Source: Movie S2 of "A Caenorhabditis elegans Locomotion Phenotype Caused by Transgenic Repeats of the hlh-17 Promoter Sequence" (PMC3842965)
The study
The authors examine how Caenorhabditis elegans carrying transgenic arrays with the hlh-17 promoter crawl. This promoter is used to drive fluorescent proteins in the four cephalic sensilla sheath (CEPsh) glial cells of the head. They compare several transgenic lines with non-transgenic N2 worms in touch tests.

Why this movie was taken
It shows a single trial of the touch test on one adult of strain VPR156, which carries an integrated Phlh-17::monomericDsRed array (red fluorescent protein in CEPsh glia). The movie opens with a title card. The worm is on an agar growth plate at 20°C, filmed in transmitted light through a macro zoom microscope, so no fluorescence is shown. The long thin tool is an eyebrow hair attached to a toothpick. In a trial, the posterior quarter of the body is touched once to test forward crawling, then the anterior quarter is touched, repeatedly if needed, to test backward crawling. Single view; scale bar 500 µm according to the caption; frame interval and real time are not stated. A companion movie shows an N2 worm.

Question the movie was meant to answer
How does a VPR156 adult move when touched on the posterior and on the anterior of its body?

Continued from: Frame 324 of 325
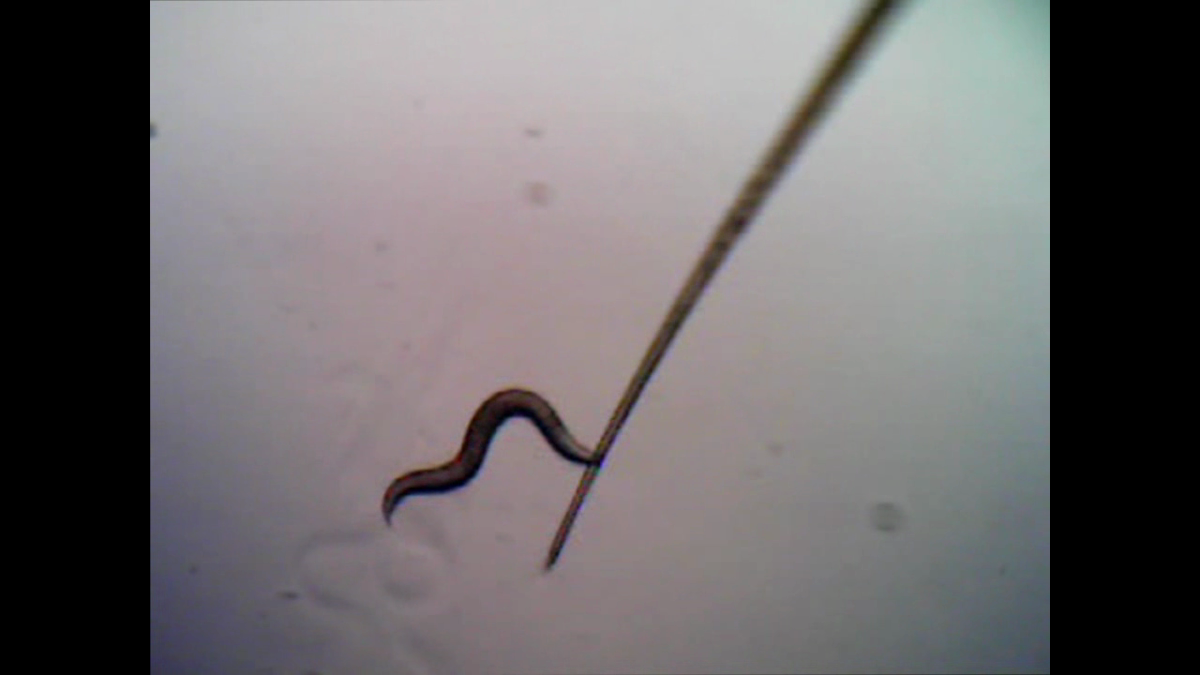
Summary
An adult *C. elegans* crawls by passing dorsoventral bends along its body wall muscles. From other work, tail touch (PLM) favours AVB and B-type motor neurons, which drive forward crawling. Anterior touch (ALM/AVM) engages AVD, AVA and A-type motor neurons, which drive backing. Real time is not stated and some video frames are repeats, so frame numbers are used.

After the title card, the worm lay in a deep loop (frame 151) and left it head first (151–161) while the hair crossed its middle and posterior body. It kept crawling forward without visible touch (161–171). Several anterior approaches produced no reversal (171–198). After likely neck contact (202, 205) it backed up from about 208 to 230, by about 0.4 mm of its roughly 0.9 mm length, and resumed forward crawling from about 232. A second reversal, from about 243, closed into a coil by 251 and stopped. Forward crawling then reopened the S-shape (268–282) and continued until the nose met the hair at 323–324, too late to judge a response.

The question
The movie answers this for one worm. After probable posterior touch, it crawled forward in coordinated, sustained waves (frames 151–171), but its head was already advancing, so touch may only have reinforced that. After likely anterior touch, it reversed twice. In the first run, existing bends passed headward, but the posterior only deepened one bend (208–230). In the second, that same-sided bend closed into a coil (243–266). Forward crawling returned each time. Touch can therefore start backing, but the worm did not sustain it. The companion N2 worm, touched repeatedly, backed about 0.6 mm with its tail bending to both sides and no coil. One worm of each kind cannot establish a strain difference or link the coil to the array or glia. Contact and force are uncertain from above.

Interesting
1. The posterior body bent to one side throughout both reversals and coiled in the second, yet forward crawling undid the coil (208–282). The switch to the opposite bend may fail in A-type motor neurons while muscle still works. A companion caption calls a milder form of the phenotype ventral. If this coil is ventral too, excess ventral drive, or tyramine lowering inhibition of ventral muscle as in omega turns (PMC3614513), is possible. I am confident of the coil, not its cause. Activating AVA with light in VPR156 and N2, while imaging dorsal and ventral A- and D-type calcium, would bypass touch. Independent insertions, promoter-only arrays and CEPsh ablation would separate array from glial effects.

2. Early anterior approaches, with the hair mostly blurred, gave no reversal (171–198), whereas sharp-focus neck approaches preceded both reversals (202–208, 241–243). Force probably explains the difference, though touch position or the worm's state could. I have low confidence in a sensory change. Force-controlled touch with ALM and AVA imaging would test it.

3. Clear head swings were absent through most of each reversal and returned with forward crawling (219–282). Tyramine from RIM could be suppressing them, as in other work (PMC3614513), so this part of the reversal programme may be intact. Confidence is moderate. Head tracking in more worms, with tyramine-deficient *tdc-1* mutants for comparison, would test it.

